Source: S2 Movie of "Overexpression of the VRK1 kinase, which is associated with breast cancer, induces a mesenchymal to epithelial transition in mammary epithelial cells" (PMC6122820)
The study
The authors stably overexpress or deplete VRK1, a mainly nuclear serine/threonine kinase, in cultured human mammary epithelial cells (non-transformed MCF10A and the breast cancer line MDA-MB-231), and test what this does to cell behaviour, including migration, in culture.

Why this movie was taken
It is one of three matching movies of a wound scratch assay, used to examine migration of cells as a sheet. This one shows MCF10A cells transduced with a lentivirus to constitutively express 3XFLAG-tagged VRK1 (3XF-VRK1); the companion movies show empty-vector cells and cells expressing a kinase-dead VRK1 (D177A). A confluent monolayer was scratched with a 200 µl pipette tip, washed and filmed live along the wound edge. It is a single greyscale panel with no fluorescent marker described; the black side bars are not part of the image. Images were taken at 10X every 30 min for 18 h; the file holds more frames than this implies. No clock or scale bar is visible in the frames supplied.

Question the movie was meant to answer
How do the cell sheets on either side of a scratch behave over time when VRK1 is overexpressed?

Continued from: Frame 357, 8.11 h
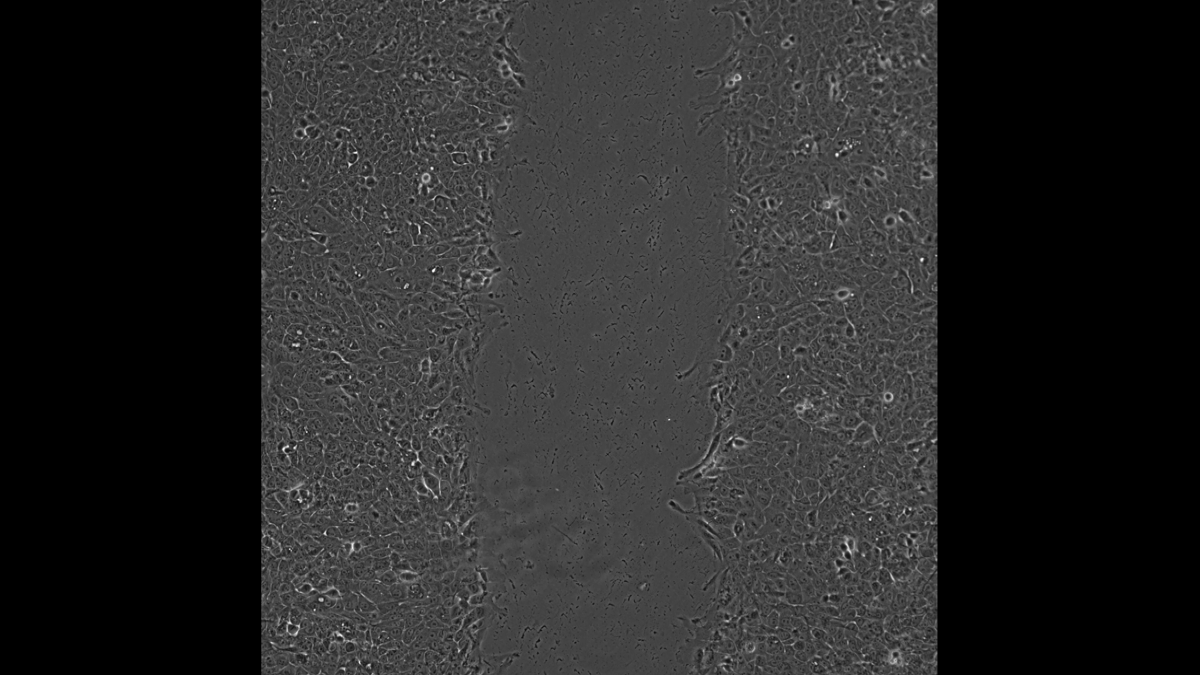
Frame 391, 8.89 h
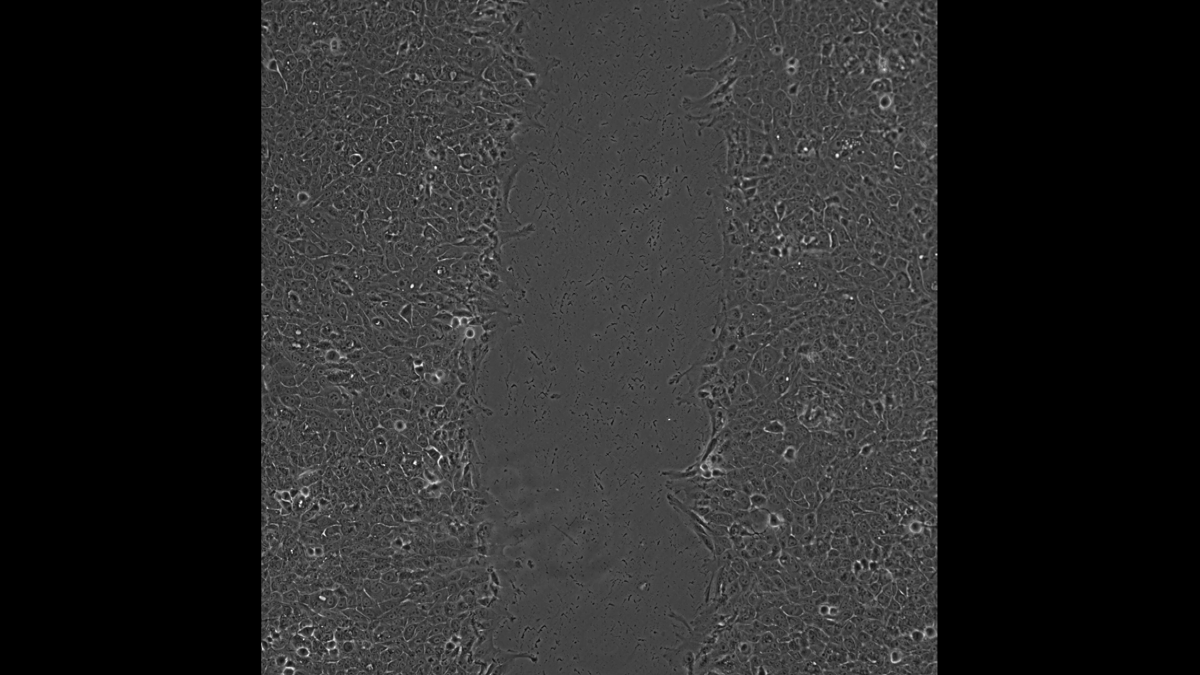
The MCF10A fronts are extending and holding more of their leading protrusions, but advance is still carried by separate groups. On the upper part of the front with the lobed group, the processes noted at 8.11 h have lengthened, and a cell between them fans into a broad wedge; their persistence fits growing adhesions. Lower down, the pointed band holds through one acquisition, then its tip pushes straighter into the wound as cells just behind become rounded and bright-edged. That could be contraction under load or cells detaching or entering mitosis. Across the wound, several edge cells elongate into or along the gap, so this front has not simply retreated, while its compact stretches lag.

Behind this second front, an oval cell becomes a smooth sphere in one step, and another becomes a bright-edged body split by a central line, probably mitotic rounding and cytokinesis. New rounded cells also appear at the margin. Division may add cells, but the narrowing comes mainly from protrusion.

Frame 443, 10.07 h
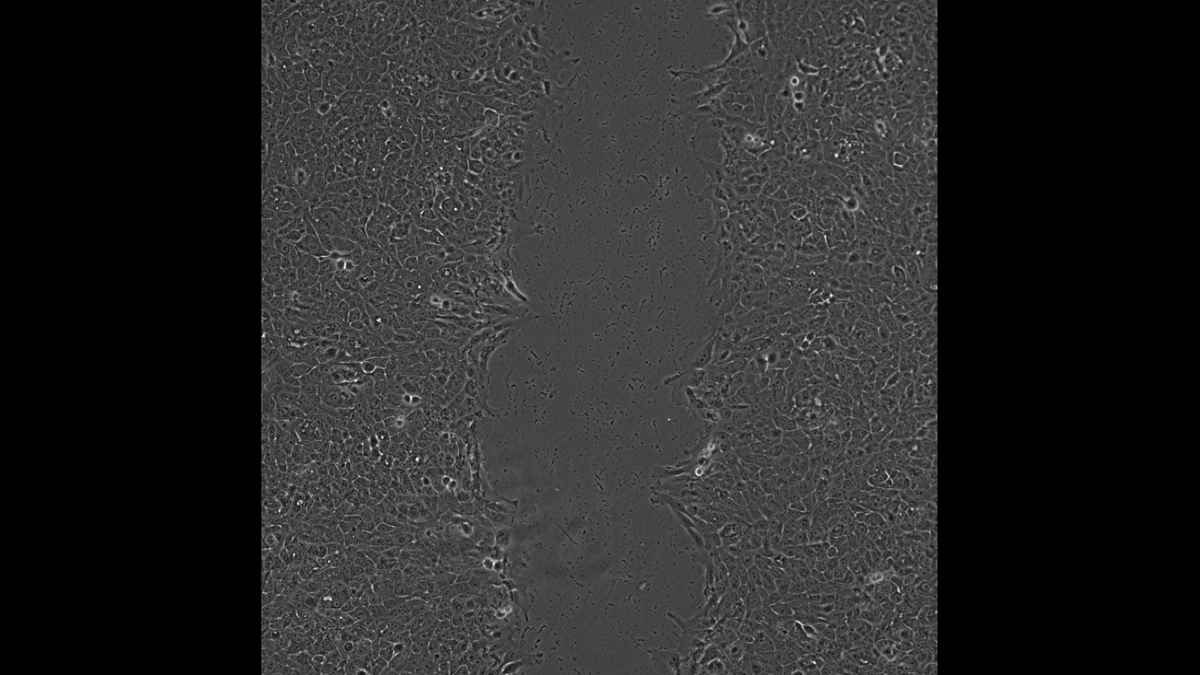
The MCF10A front opposite the lobed group is now advancing collectively too: a fan of spindle-shaped cells converges on a tip that projects into the wound, over a smooth concave edge. The fan forms where rounded cells sat at 8.89 h, and it persists through the next acquisition as one cell near its tip turns bright-edged and narrow. Converging follower cells fit tension passed through junctions behind a leader. In other epithelia, such arcs often carry a contractile actomyosin cable, so one is probable here. The upper part of this front also gains ground.

Across the wound, the upper process and the low spindle cell reach farther, while bright, rounded cells remain behind the pointed band, perhaps dividing or detaching.

Division continues: deeper in the fan's sheet, a box-shaped, bright-edged cell becomes a two-lobed pair in one step, probably cytokinesis. A nearby smooth sphere has stayed round for over an hour, so its mitotic reading is less secure.

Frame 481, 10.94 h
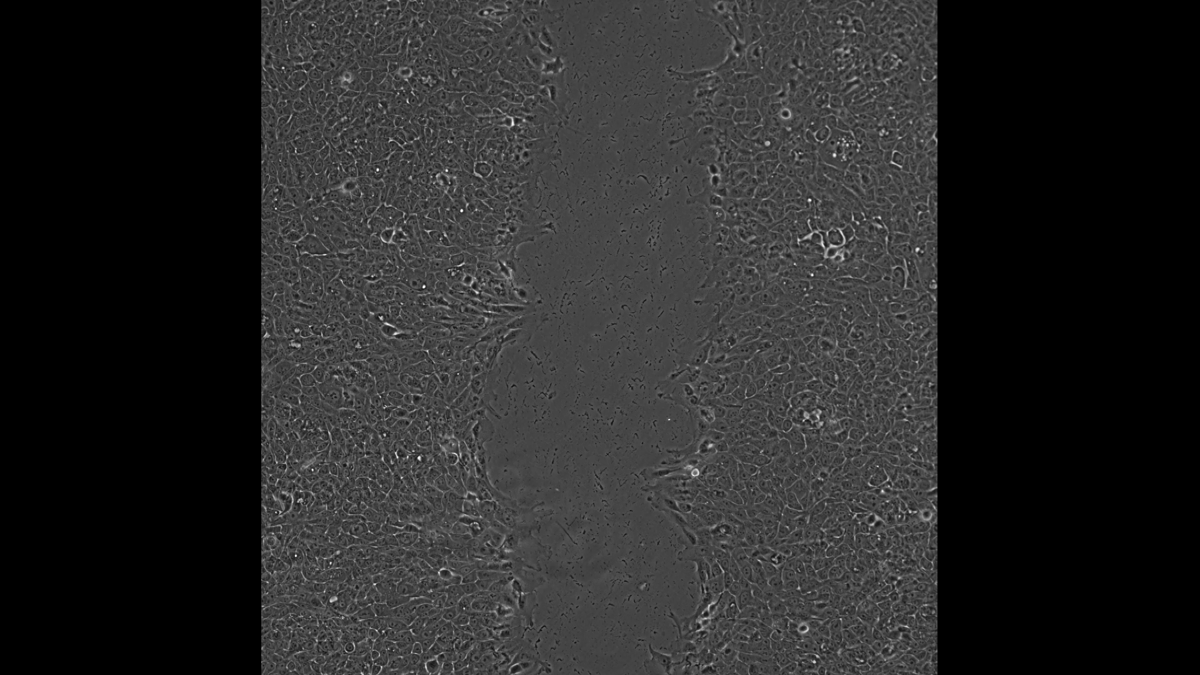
The MCF10A fronts keep advancing, taking nearly a tenth off the wound width since 10.07 h, while cells at the very edge appear to divide, so proliferation and migration now overlap in the same cells. At the fan's tip, the narrow, bright-edged cell becomes a rounded, two-lobed pair, then gives way to darker, elongated bodies at the next acquisition. This is probably cytokinesis and daughter re-spreading, and the converging followers stay in place, so the fan's traction does not rest on that cell alone. At the opposite front, an edge cell rounds and then resolves into two touching bodies, probably another division.

Below it, most of the rounded cells behind the pointed band flatten as the band's tip advances slightly, favouring transient rounding over detachment; one sphere remains. The upper process holds beneath a concave edge, although some processes across the wound withdraw.

Deeper in this sheet, a contiguous patch of cells gains bright borders in two steps. Such grouped change suggests locally loosened or retracting contacts, or crowding and extrusion, rather than synchronous mitosis.

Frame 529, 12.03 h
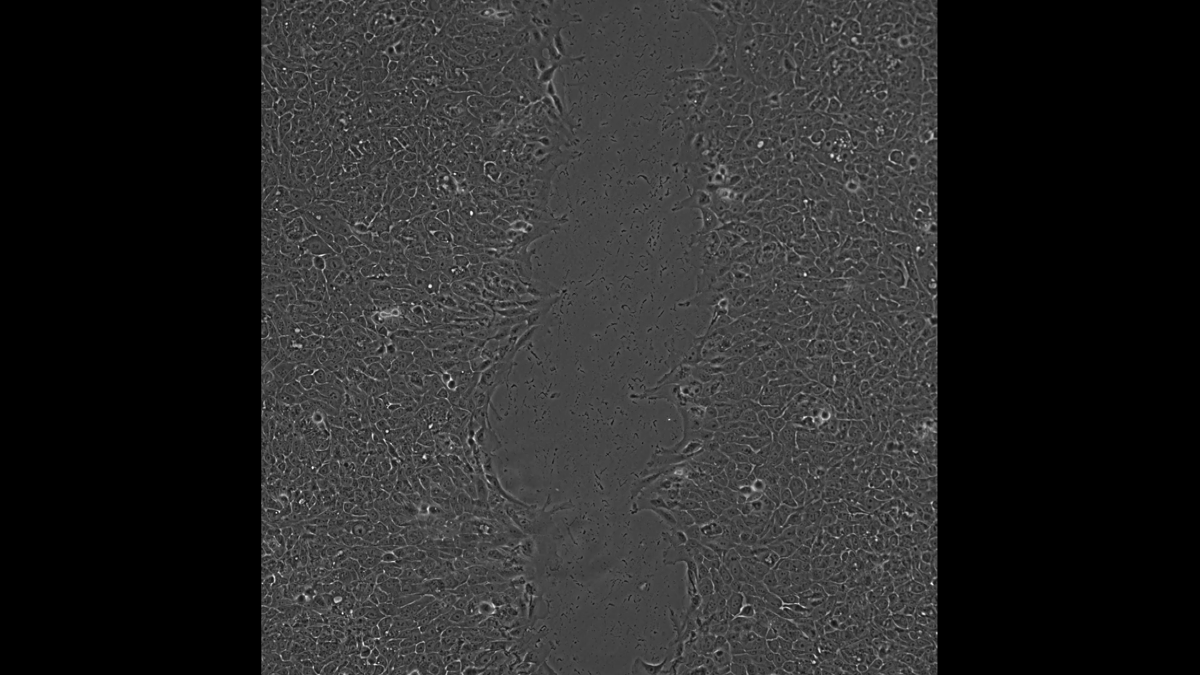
The MCF10A sheets are now advancing through anchored leader groups, and the wound edge between those groups is being pulled taut. The fan's tip gains about a cell width with its followers still converging on it. Opposite, one pointed process lengthens into the wound and the low band's tip moves forward too. Slender cells now lie lengthwise along the arc below the fan, which strengthens the case for a contractile actomyosin cable there, though no label shows one.

The patch of bright-bordered cells has flattened, so transient retraction or loosened contact fits better than group extrusion. The sphere behind the low band gives way to elongated, then flatter cells, favouring re-spreading over detachment. An edge cell below the former patch narrows and then rounds while a thin process stays ahead of it, either entering mitosis or losing traction.

Deep behind the fan, a smooth sphere becomes a bright two-lobed pair in one step, probably cytokinesis.

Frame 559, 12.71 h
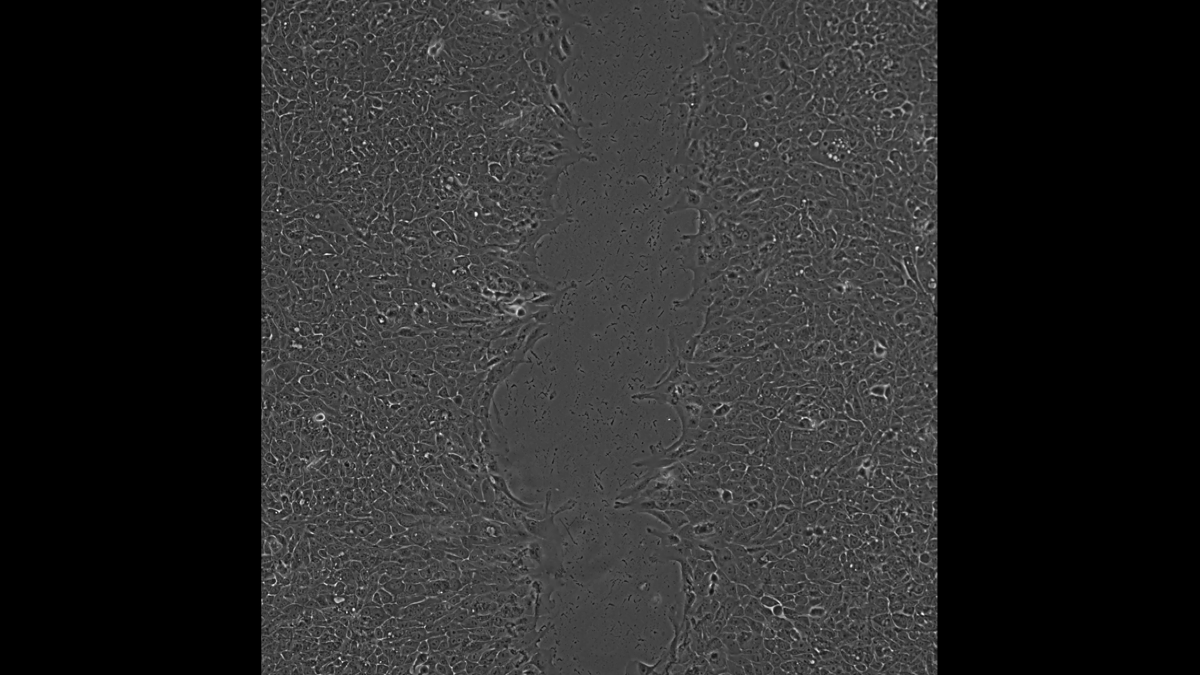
The MCF10A sheets are narrowing the wound fastest where leader cells face each other. Below the arc under the fan, an edge cell spreads a broad lamella with several thin processes, while a slanted spindle group opposite lengthens toward it, leaving only a few cell widths between them. The upper front on the fan's side also gains ground. The pointed band barely moves and the arcs lag, so adhesion and traction remain concentrated at separate points, with tension probably carried along the edges between them.

The fan holds its tip, advancing slightly, as cells just behind it become bright-edged and one rounds up, perhaps for mitosis. Deep behind it, the two-lobed pair separates and then flattens over two acquisitions, strengthening the cytokinesis reading. The rounded edge cell opposite flattens while its thin process persists, making lasting traction loss unlikely, though division is unresolved. A bright-bordered group behind the arc appears and fades within about an hour, another sign that such retraction is usually transient.

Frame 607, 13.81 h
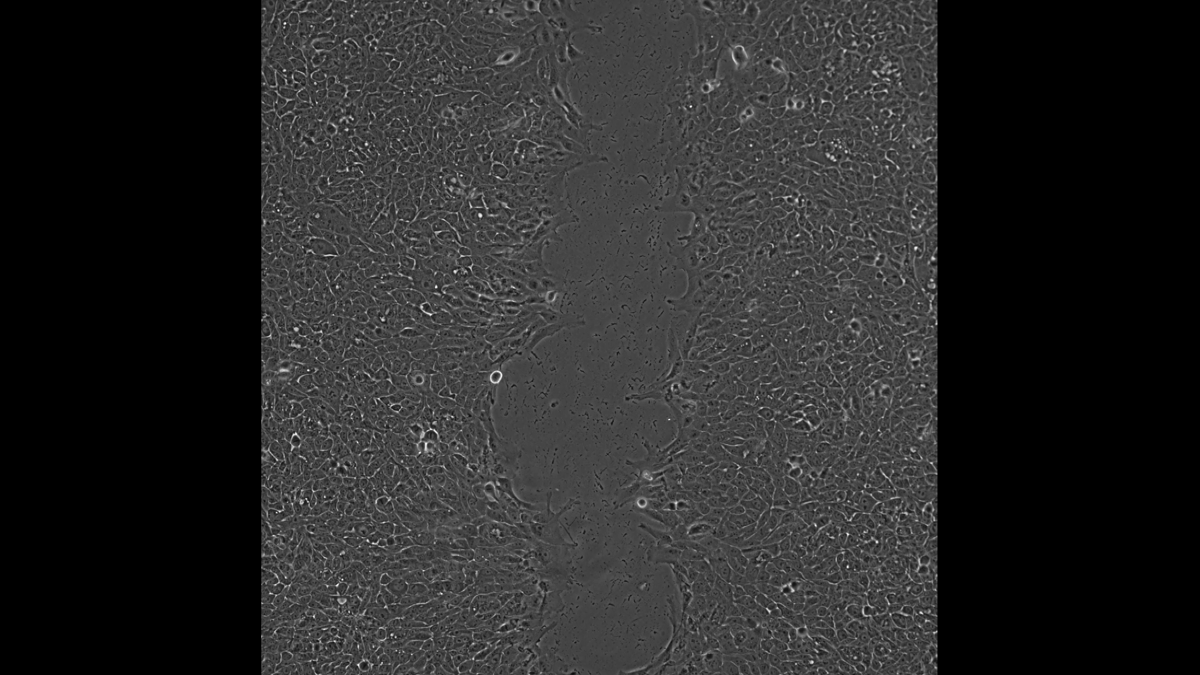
The MCF10A sheets keep narrowing the wound, but leadership is changing hands as leading cells round up. In the fan, the bright-edged cell behind the tip first stretches into a long, narrow body; one acquisition later the tip has drawn back and a rounded cell sits there, while a neighbour just below pushes its pointed process well past its old position. The group's traction therefore seems shared, so another cell can lead. Opposite, the low band sharpens, then most of it pulls back, leaving a small bright sphere behind a faint tip, possibly a cell losing adhesion or entering mitosis. The broad lamella facing it holds and gains slightly, as does the upper front on that side.

An edge cell on the arc below the fan rounds through two acquisitions, probably entering mitosis, though detachment is possible. Deep behind it, a sphere becomes a two-lobed pair and then flattens, probably cytokinesis. Several cells near the upper opposite front also round together, one apparently as a pair; crowding or stress could contribute besides division.

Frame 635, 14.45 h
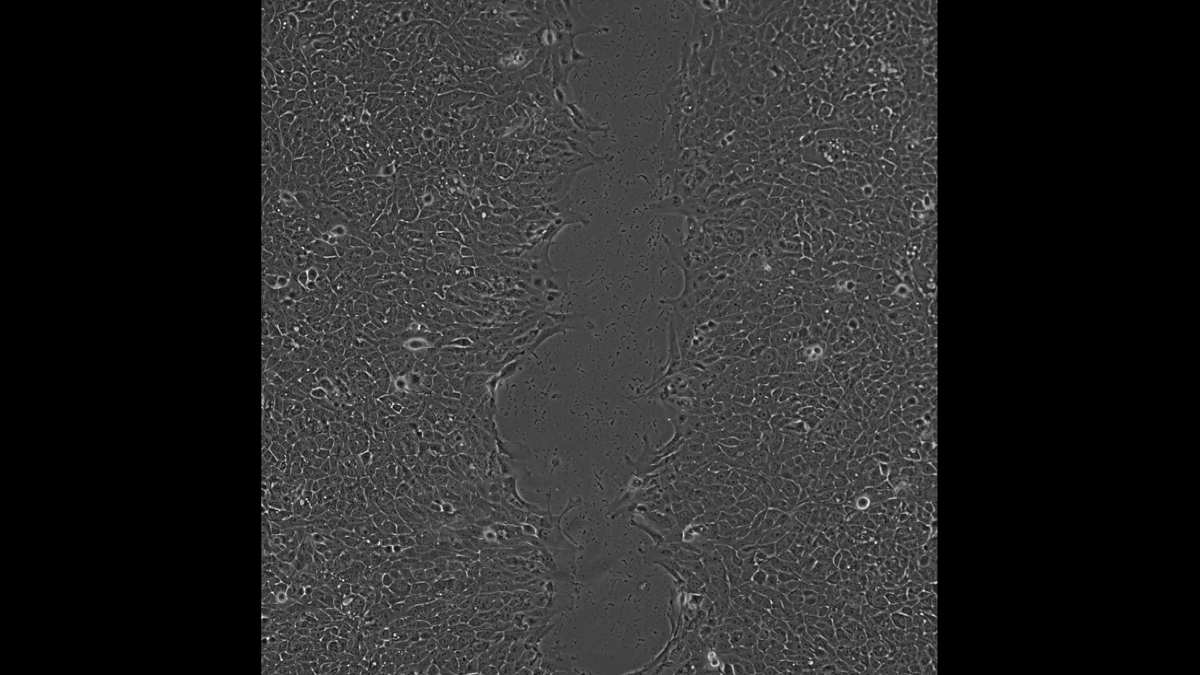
The MCF10A fronts gain modestly while rounded leading cells divide and return to the sheet, so division is interrupting traction only briefly. The edge cell on the arc below the fan goes from a sphere to two touching bodies lined up along the margin, then flattens there. This settles its earlier ambiguity in favour of mitosis; tension along the arc may have oriented the division. The fan's rounded cell also becomes two touching bodies and then flattens while the neighbouring tip holds, so a leader has probably divided and been replaced, supporting shared leadership. Opposite, the low band extends again and its bright sphere is gone, so permanent adhesion loss there is unlikely.

A deeper cluster behind the arc becomes several lobes and then flattens, perhaps neighbouring divisions, and a nearby sphere becomes a probable daughter pair. The grouped rounding near the upper opposite front also resolves, arguing against lasting damage. One sphere behind the upper fan-side margin turns granular, through blebbing that could accompany either cytokinesis or apoptosis. Forward gain is clearest at a pointed process above the fan.

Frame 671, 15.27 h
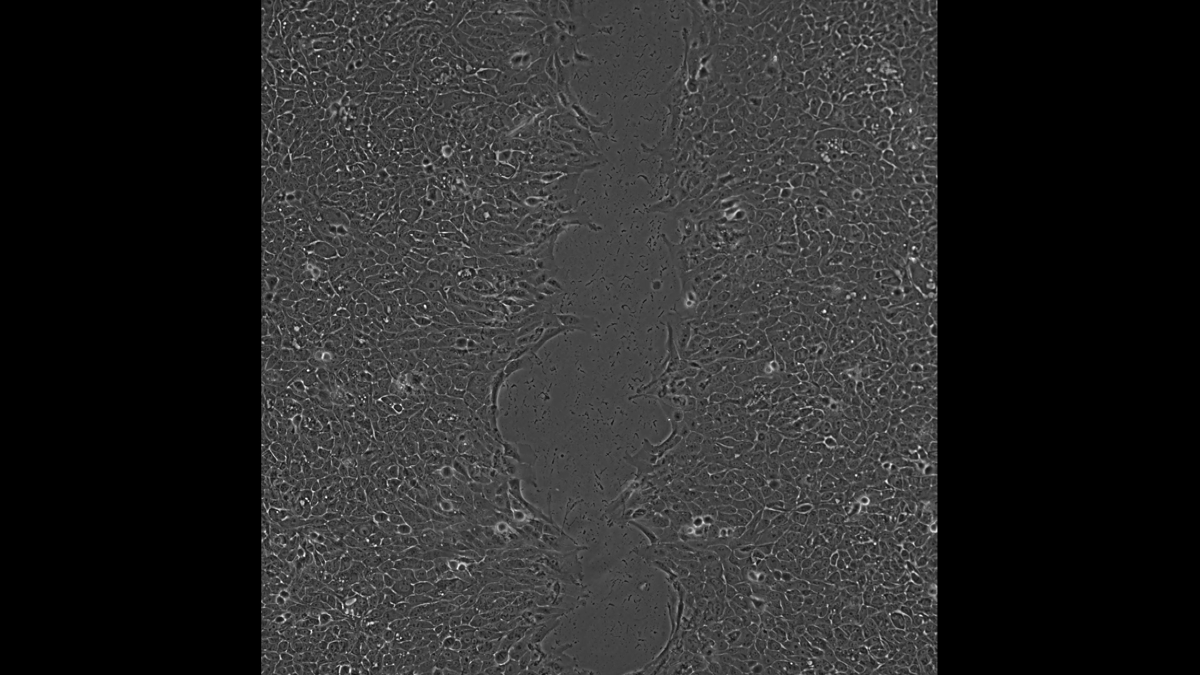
The MCF10A sheets mostly hold their fronts while another round of divisions runs behind them. In the lobed group's sheet, a deep sphere becomes a two-lobed pair, then one lobe dims and flattens at the next acquisition, so its daughters are probably re-adhering at different rates. Nearer that margin, a bright-edged group resolves into about four small round bodies, probably from neighbouring divisions, and a sphere farther along the sheet becomes lobed as an adjacent pair darkens and flattens.

The granular cell behind the upper fan-side margin now appears as two dark-centred bodies, so its blebbing fits cytokinesis better than apoptosis.

The fan, low band and pointed process above the fan keep their tips, suggesting durable adhesions. Opposite the fan's upper side, an edge process withdraws and its arc smooths as a nearby cell rounds, perhaps for mitosis; tension along the edge could do this without a leader. The broad lamella below the fan's arc stays close to the facing cells without contact, so the wound narrows little overall.

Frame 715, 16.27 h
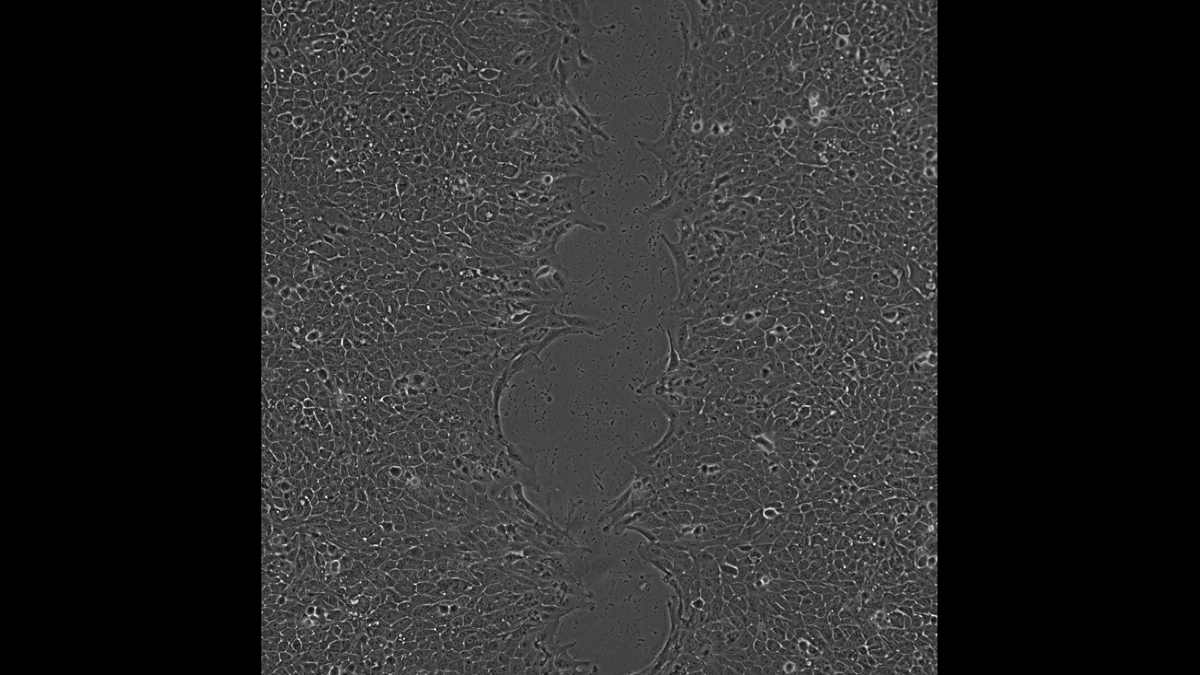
The MCF10A sheets resume modest, patchy advance while divisions continue behind the margins. The fan pushes its tip roughly a cell width farther with a broad cell body following, and farther down the same front, cells send new processes into the wound, so traction is being rebuilt at several points. The opposite spindle group also lengthens toward the facing lamella without touching it. The low band instead loses its sharp tip, probably because its leading adhesions released; the arcs scarcely change.

Behind the front opposite the fan, a sphere becomes a two-lobed pair within one acquisition, probably cytokinesis. Two box-shaped, bright-edged cells nearer the upper margin become a sphere and a lobed body, suggesting neighbours at different stages of division. A deeper bright-edged group turns into an irregular cluster, from several divisions or perhaps cell death. The rounded edge cell suspected of mitosis flattens back, as does the group of four bodies, so those cells have probably re-adhered.

